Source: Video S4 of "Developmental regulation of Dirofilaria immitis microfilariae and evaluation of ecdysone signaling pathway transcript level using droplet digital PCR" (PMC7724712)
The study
The authors take microfilariae of the dog heartworm, Dirofilaria immitis (Missouri strain), from the blood of infected dogs and keep them in culture at 26 °C for up to 22 days. They test how culture media, serum, mosquito cells and the hormone 20-hydroxyecdysone affect development and motility, and measure transcripts of ecdysone signalling genes.

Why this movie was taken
The paper sorts cultured larvae by body form into classes and gives one movie of movement for each. This one shows a larva of the class called "late sausage". It is a single-panel greyscale transmitted-light view with no fluorescent marker. A scale bar at lower right appears to read 10 µm. No clock is printed; the frame interval, day of culture and culture condition of this larva are not stated. Elsewhere, the paper scores motility as any movement within 30 s. The paper does not label body parts in this movie.

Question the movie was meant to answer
Does a larva of this class move, and if so, how, how much, and with which parts of the body?

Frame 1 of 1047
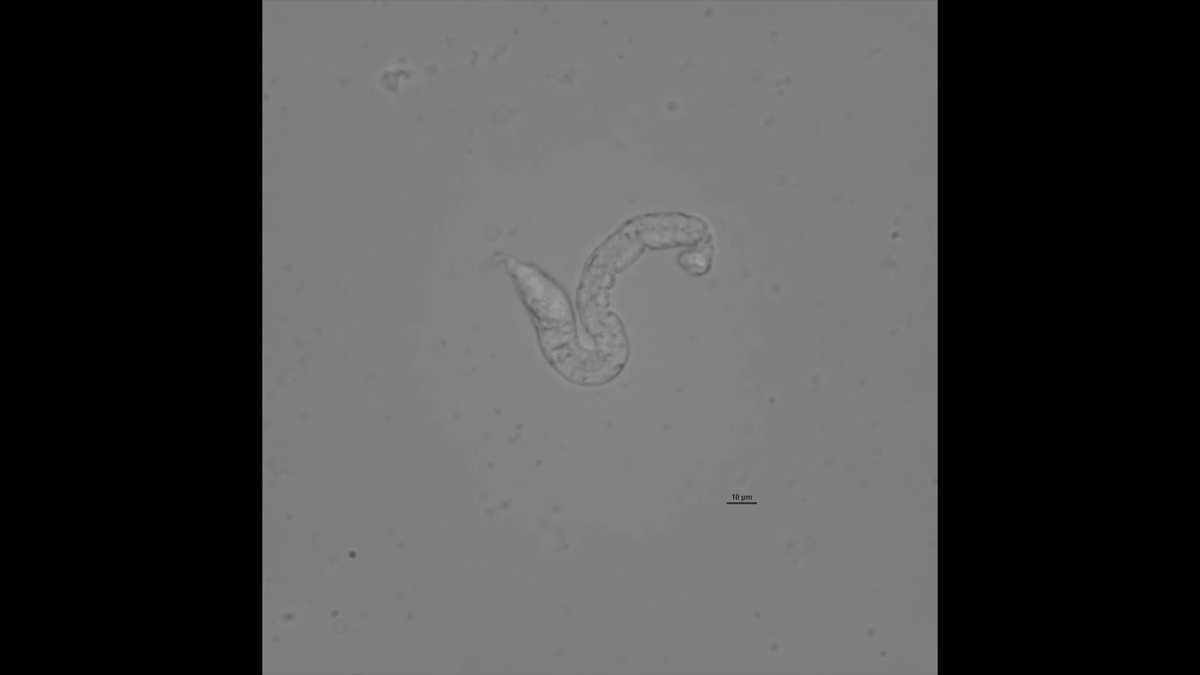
This is a first-stage heartworm larva remodelling itself from a bloodstream microfilaria into a stouter parasitic form. In a mosquito, microfilariae enter the principal cells of the Malpighian tubules and develop there (PMC9753289); the slender form, about 300 µm long, becomes a shorter, sausage-like L1 averaging about 190 µm in one mosquito host (PMC4382832). Here culture at 26 °C stands in for the mosquito, and the larva measures roughly 135 µm along its curve, plus whatever the hook hides, and about 14 µm across, fitting that form.

Nematodes bend with longitudinal body-wall muscle only. Contraction on one side shortens it, while the pressurised body and elastic cuticle resist and restore the shape. The movie asks how much of this machinery still works in a late sausage larva.

The larva now lies in an S, with a tight mid-body fold and a hooked, blunt end that is probably the head. The opposite end tapers to a thin, curved thread, probably the tail spike of sausage forms. Its interior is granular, and its body wall is continuous but creased and scalloped on the side facing the hook. One frame cannot tell whether muscle is actively holding these bends or whether the larva is resting in them.

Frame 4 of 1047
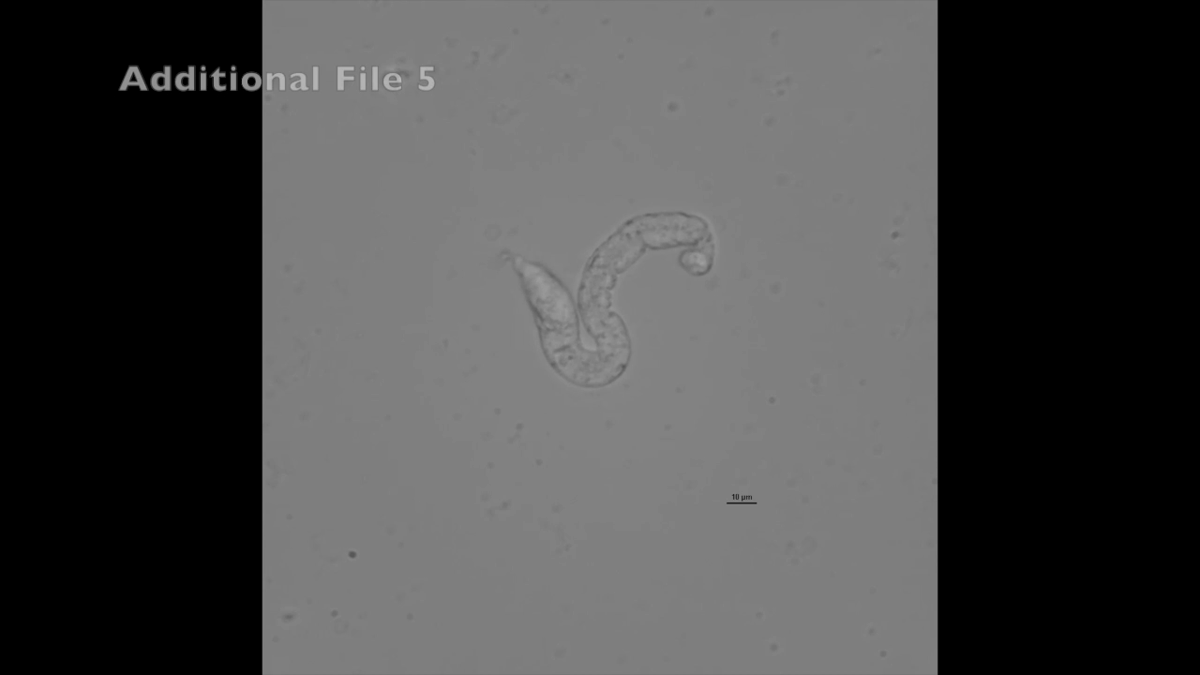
The larva is moving, but only slightly. The limb carrying the thin tapered end swings about 2–3 µm toward the mid-body, slightly narrowing the cleft inside the fold, while the bend itself shifts by less than a micrometre. The hooked, blunt end barely moves, and particles around the larva stay put, so stage drift or flow carrying the whole animal does not explain the change.

The simplest reading is that body-wall muscle on the inner side of the fold is shortening a little more, pulling the rear limb in. Relaxation of opposing muscle or elastic recoil of the cuticle could give the same small swing, and this short interval cannot separate them. The movement is local, without a bend visibly travelling along the body, so it gives no sign yet of swimming. It does suggest that at least part of the S posture is adjustable and not a fixed, rigid shape.

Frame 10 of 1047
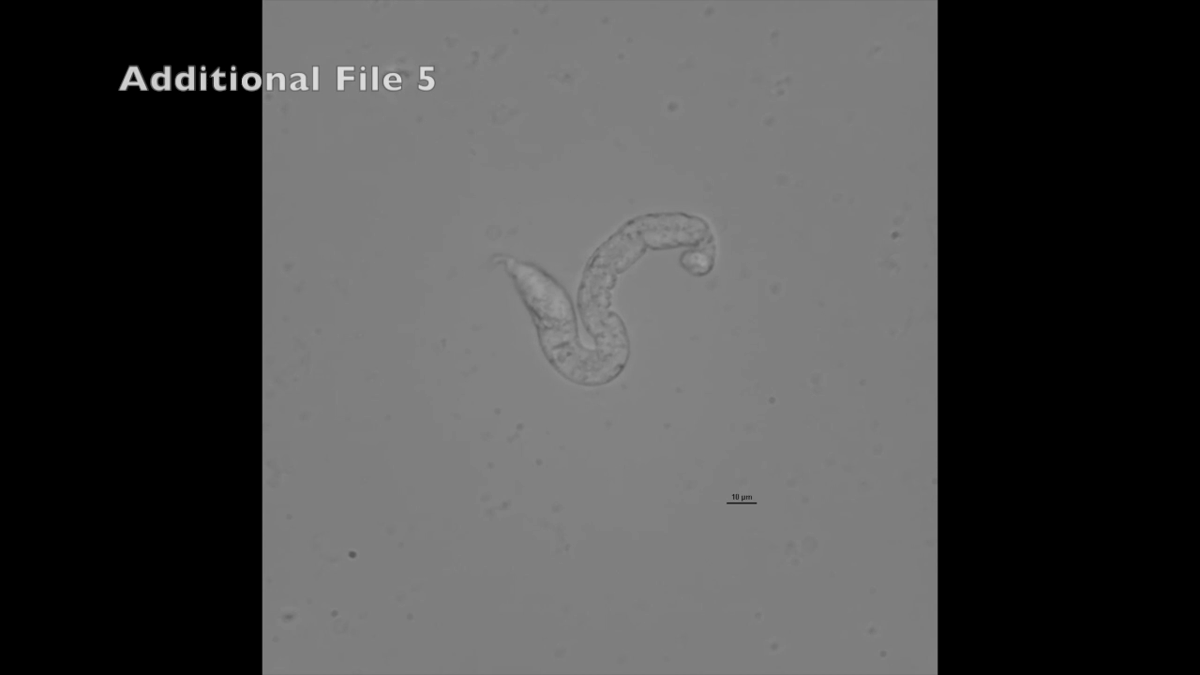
The larva reverses the earlier swing. The limb carrying the tapered end moves about 2 µm away from the mid-body, reopening the fold by about 6°, while the hooked blunt end and the bend itself shift by less than about a micrometre. Neighbouring particles stay in place, so the limb is again moving relative to the rest of the body, pivoting near the fold.

A swing in and back out makes slow passive settling less likely and favours small, repeated muscle adjustments. Muscle on the inner side probably relaxed, letting internal pressure and cuticle elasticity open the bend. Contraction of the outer muscle could have helped, and the outline cannot separate the two. The return is spread over two successive camera images; the apparent pause before it is only one image held for several frames, so it says nothing about muscle holding still.

The thin, curved thread at the tapered tip travels with the limb, which fits an attached tail spike better than loose debris.

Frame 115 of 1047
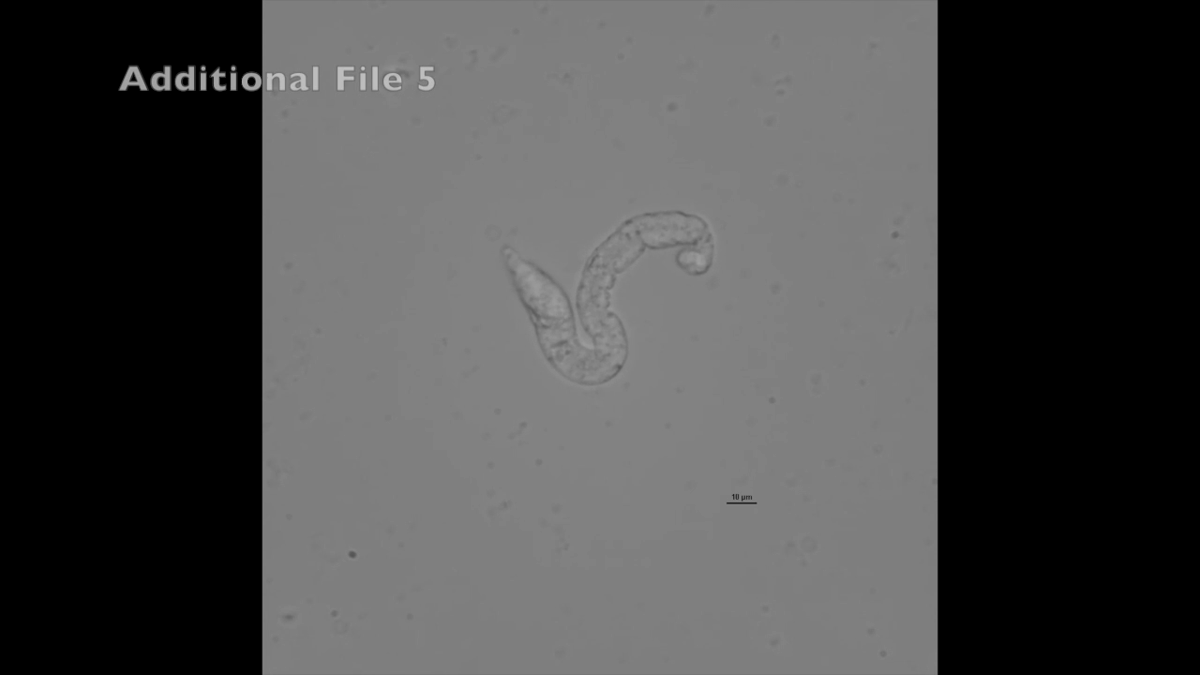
The larva bends in both halves. Early in the interval the rear limb swings about 2 µm toward the mid-body while the forward arch uncurls, lifting the hooked, probable head end about 3 µm away from the fold; both reverse within a few camera images. Later the rear limb opens to its widest position so far as the hook dips about 1 µm toward the fold, and both then ease back.

The pairing is informative. Because the body is an S, the wall that is concave at the fold is convex at the arch. Shortening that one side along the body would close the fold and open the arch together, as happens early on, and releasing it or shortening the opposite side would do the reverse. Forces passed along the pressurised body could also couple the ends, so muscle activity at both sites is probable and not proven.

The fold shifts by less than a micrometre and the larva keeps its S shape. No bend travels along the body and the larva gains no ground, so it is motile but not crawling or swimming. In the mosquito this stage lives inside a cell and has little need to travel, which may fit this restricted movement.

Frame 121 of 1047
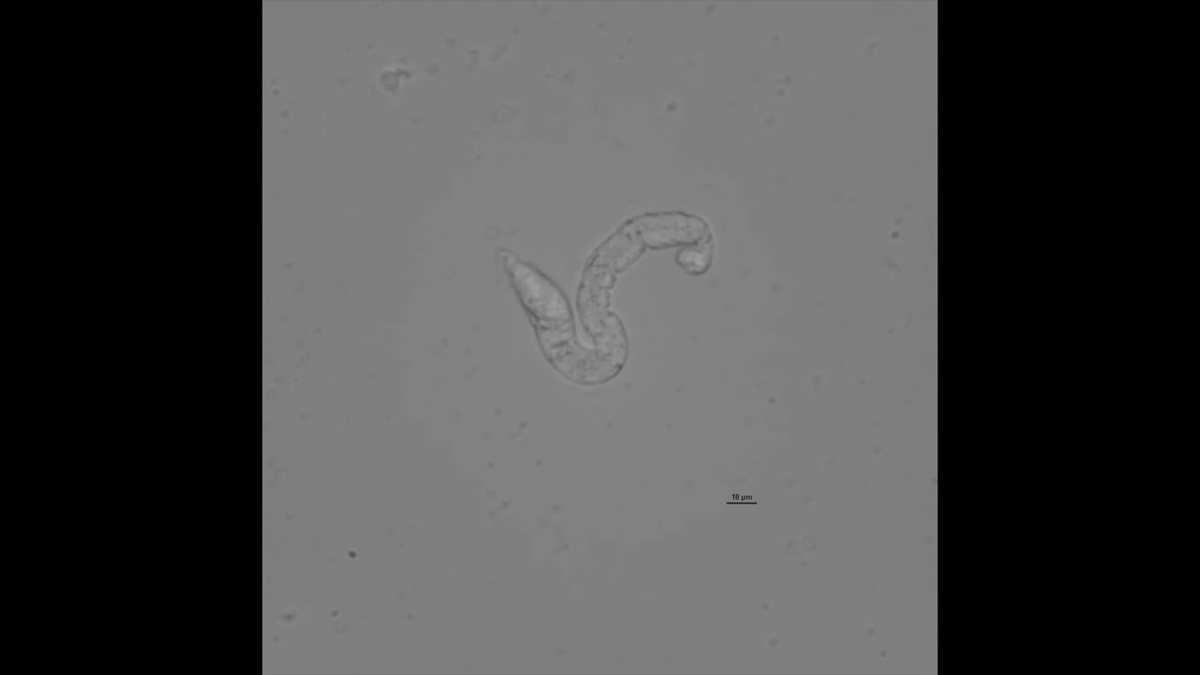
The larva opens its fold a little as the rear limb drifts outward. The limb near its tapered end moves by only about 0.5–1 µm, well under the earlier 2 µm swings, and the fold angle widens by about 1°. The fold stays put and the hooked, probable head end shifts by a few tenths of a micrometre at most. The limb keeps its length, so the larva is opening the bend slightly and not stretching or pulling in its tail.

Muscle on the inner side of the fold is probably easing its tension while internal pressure and the elastic cuticle push the bend open; a weak pull by the outer muscle would look the same. The interval covers only about two or three camera images, so it shows a small adjustment and cannot give its time course. The front half is quiet for the moment.

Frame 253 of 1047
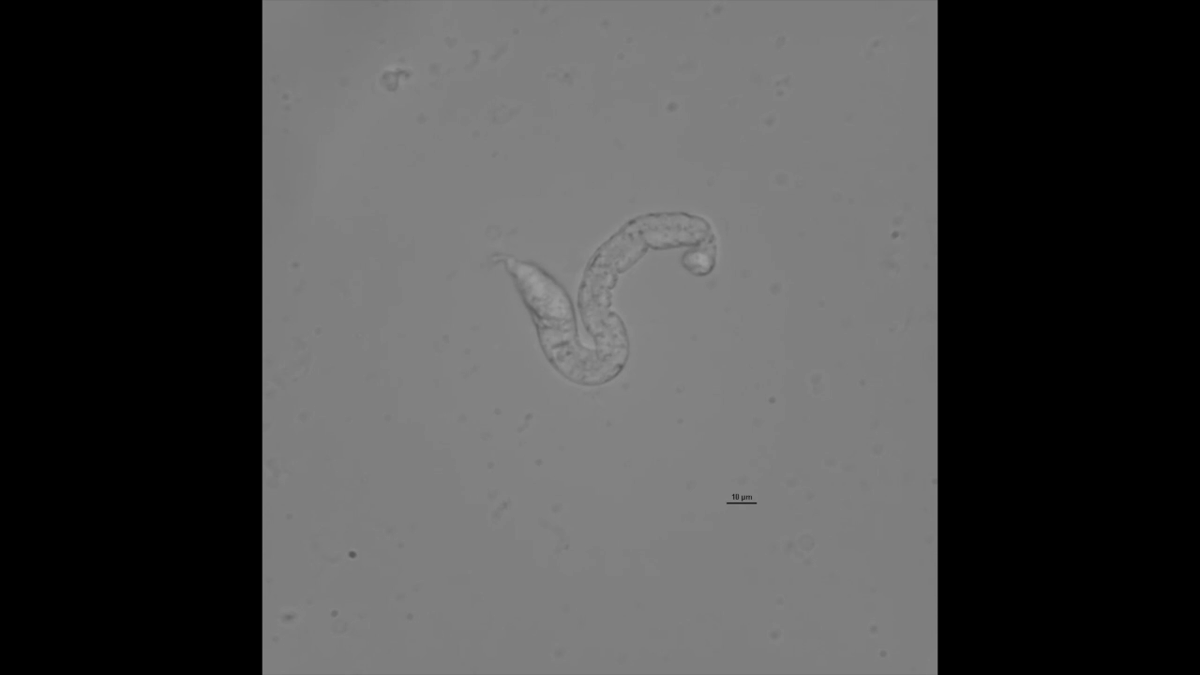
The larva keeps rocking its rear limb and also works its hook. First the hooked, probable head end dips about 1.5–2 µm toward the fold with the rear limb held outward. Then the rear limb swings in by about 2 µm as the head lifts away from the fold by more than 2 µm from its dip, and both return. Two weaker inward swings of about 1 µm follow before the larva quietens. Fold closing again accompanies lifting of the front, which fits muscle shortening along one side of the body, although mechanical coupling through the pressurised body is possible.

The front half also creeps about 1 µm away from the rear limb, mid-body included, so part of that displacement is a slight lean and not flexion at the hook.

The tail spike straightens slightly or shortens in some images and is curved in others, but it is curved with the limb both in and out. Its shape therefore does not follow each stroke simply; a flexible thread, slight rolling of the tail or tilt out of focus could all change it. The S shape persists, no bending wave travels along the body, and the larva still goes nowhere.

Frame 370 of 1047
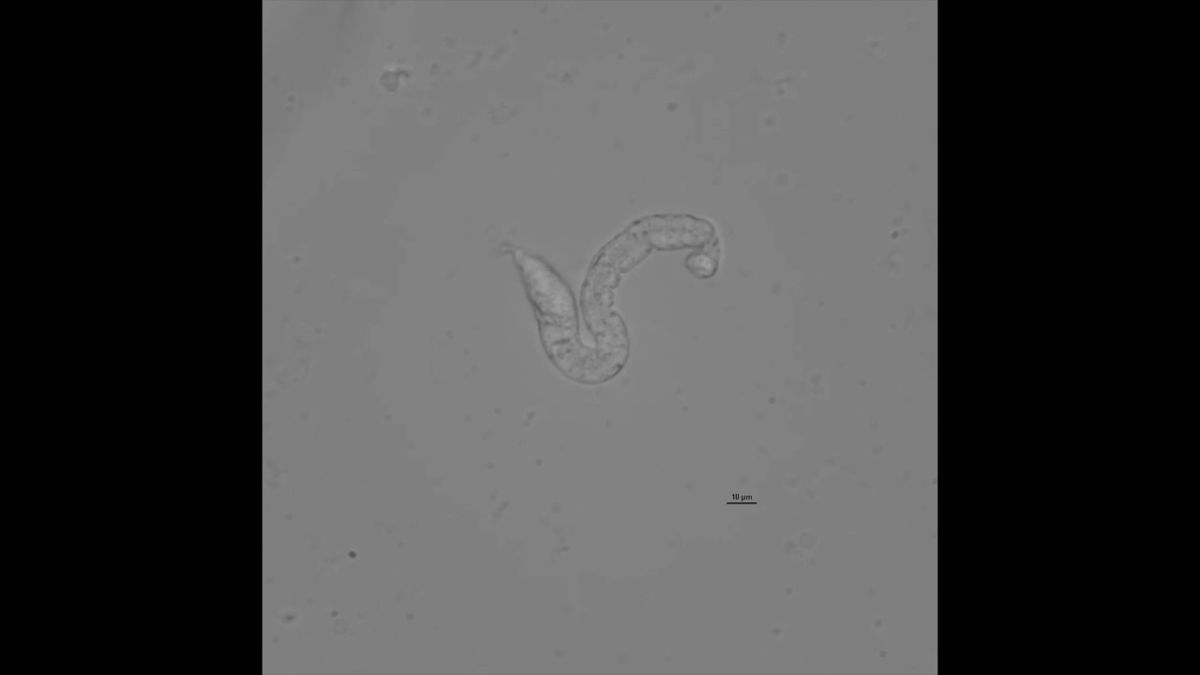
The larva makes a stronger coordinated bend and then settles into a slightly different lean. The hook first tucks about 2 µm toward the fold. The rear limb then swings in by nearly 4 µm while the hooked, probable head end lifts by nearly 4 µm from its tuck and the arch tilts toward the rear limb. This again fits shortening of one body side in both halves, with passive coupling as an alternative. The rear limb springs most of the way back within a few images.

Afterwards the forward arch leans steadily away from the rear limb by about 2.5 µm and carries the mid-body about 1 µm. The rear limb also creeps the same way and ends about 3 µm from where it began. Most of that is shared: its distance to the mid-body falls by only about 1 µm and the fold closes by only about 2°. The larva has therefore mainly pivoted a few degrees about its fold, perhaps by shifting its contact with the substrate, and inner-side tension need not have risen much.

Stuck debris has not moved, so this is not stage drift. The larva is active on both sides of the fold but does not travel.

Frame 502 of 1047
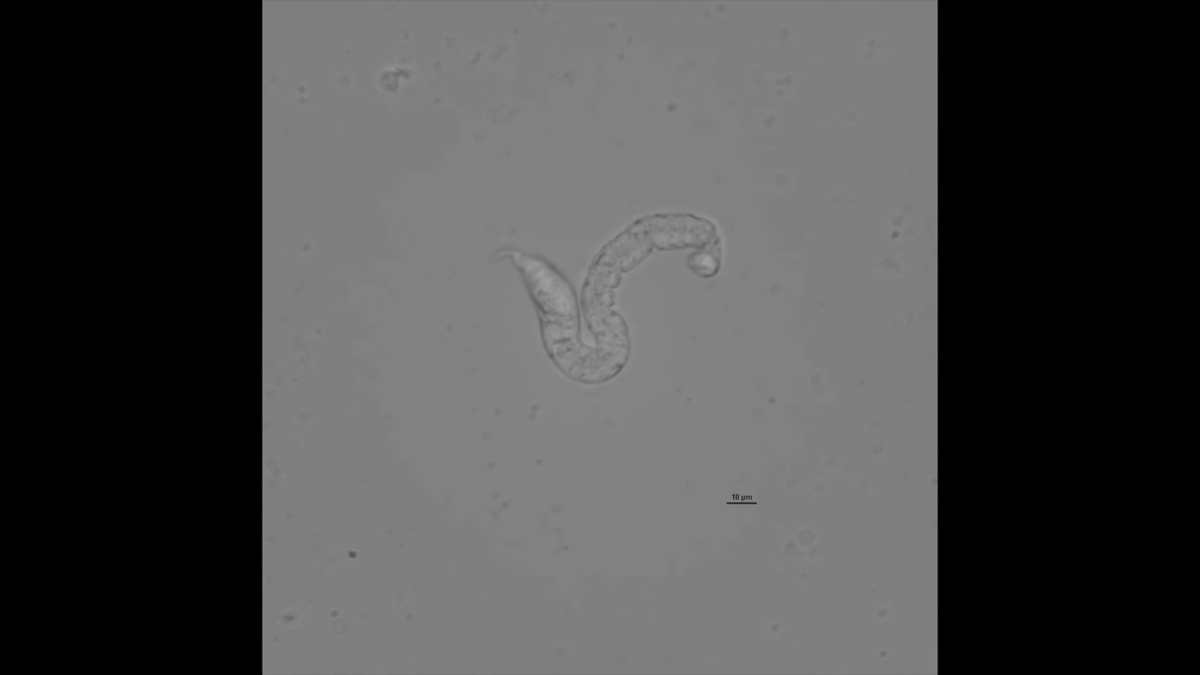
The larva returns to nearly the same posture after two brief bouts of bending. In the first, the rear limb swings in by nearly 3 µm while the front half moves by less than about a micrometre, then slips back. In the second, the rear limb moves in by just over 1 µm and the hooked, probable head end is drawn about 1.5 µm toward the rear limb, with the arch following by less. Both recover quickly. Inner-side muscle behind the fold probably shortens in each bout, and the second suggests some activity in front as well, although the fold closing could also pull the front along.

Between bouts the larva is almost still. Low muscle tone, cuticle stiffness or contact with the substrate could each hold the bends there.

The tail spike shortens and blurs in the second bout, then sharpens into a hooked thread again. Tilt or rolling can therefore mimic unbending, so its outline is not a reliable sign of flexibility. The larva makes no travelling bend and gains no ground.

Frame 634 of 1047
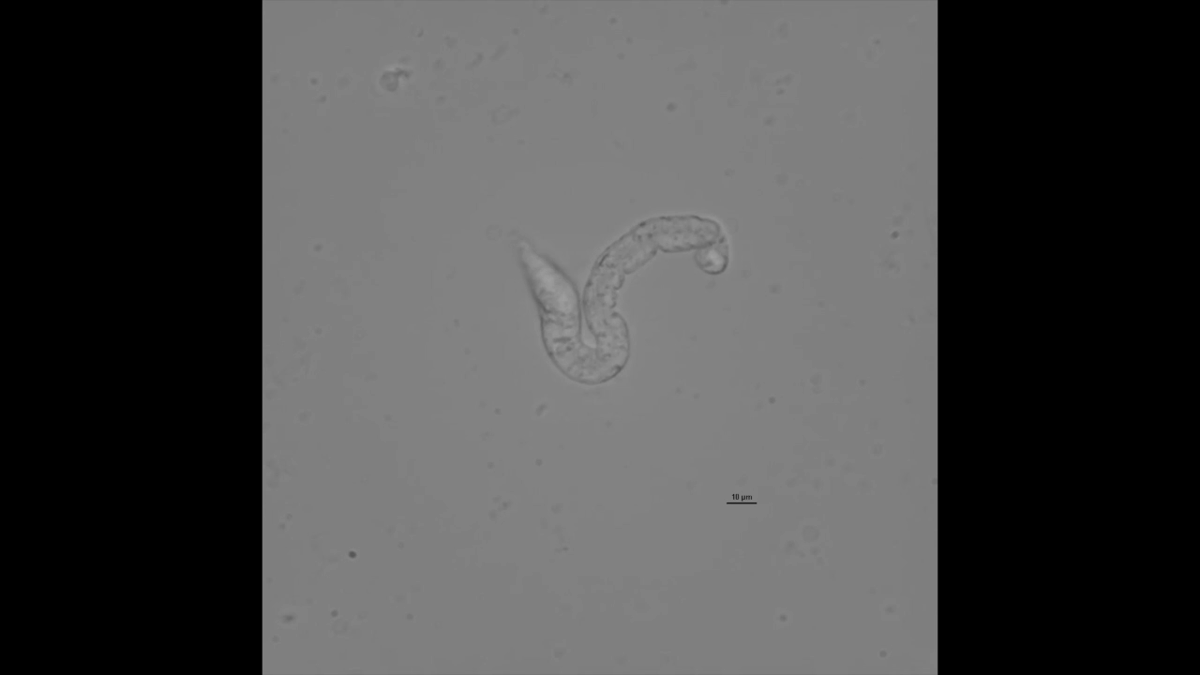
The larva bends strongly at both ends, at different times. Early on, the arch and the hooked, probable head end dip toward the fold, the head by about 2.5 µm, while the rear limb opens by just over 1 µm. After both recover, the rear limb makes a much larger inward stroke of about 4–5 µm that closes the fold by roughly 10°, holds for a few images and springs back; the front half moves by less than about 0.7 µm during it. Late in the interval the rear limb opens with another head dip, then swings in as the head end swings outward and up by about 3 µm, opening the hook by several degrees.

The paired movements fit shortening of one body side or the other along much of its length. The isolated rear stroke shows that the rear half can also bend almost alone, probably by inner-side muscle near the fold. Passive forces along the pressurised body may add to the paired ones.

The rear limb's tapered tip blurs, so it is probably tilting out of the focal plane as well. Net of the strokes, both limbs lean another 1–1.5 µm the same way with the fold almost as wide as before. Without a travelling bend, the larva still gains no ground.

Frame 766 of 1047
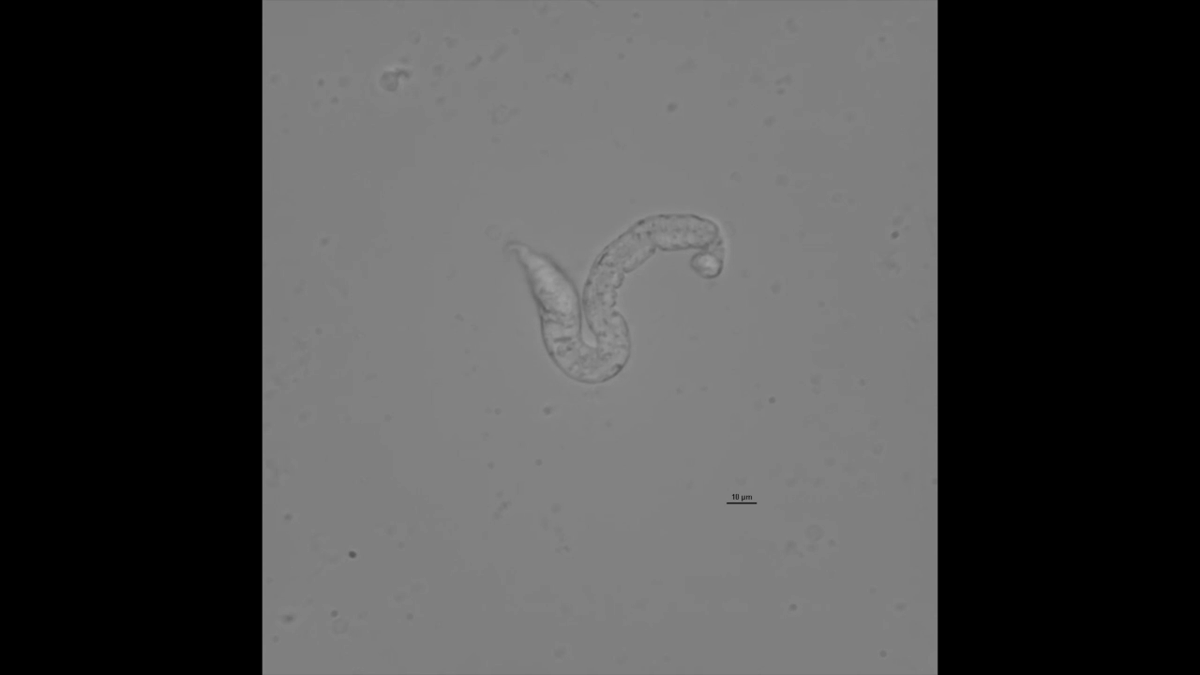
The larva now makes its strongest rear strokes so far. The hook first settles back about 2 µm from its outward swing, and a little later the front dips toward the fold as the rear limb opens. The rear limb then swings in by nearly 6 µm within two or three camera images, closing the fold by about 12° and bringing the limb against the mid-body, and springs back. After a wide outward swing it strokes in again by 4–5 µm and returns. Shortening of inner-side muscle is the likeliest driver of such quick, reversible strokes; elastic recoil and internal pressure probably help reopen the bend.

During the first big stroke the hooked, probable head end lifts by almost 2 µm, recovering from its dip, and the arch shifts by less than a micrometre. The rear half therefore does most of the bending, with the front joining more weakly.

The rear limb ends within a fraction of a micrometre of its starting position, although its tip and spike blur and sharpen on the way, suggesting tilt or roll. The fold stays put, and the larva makes no travelling bend or progress.

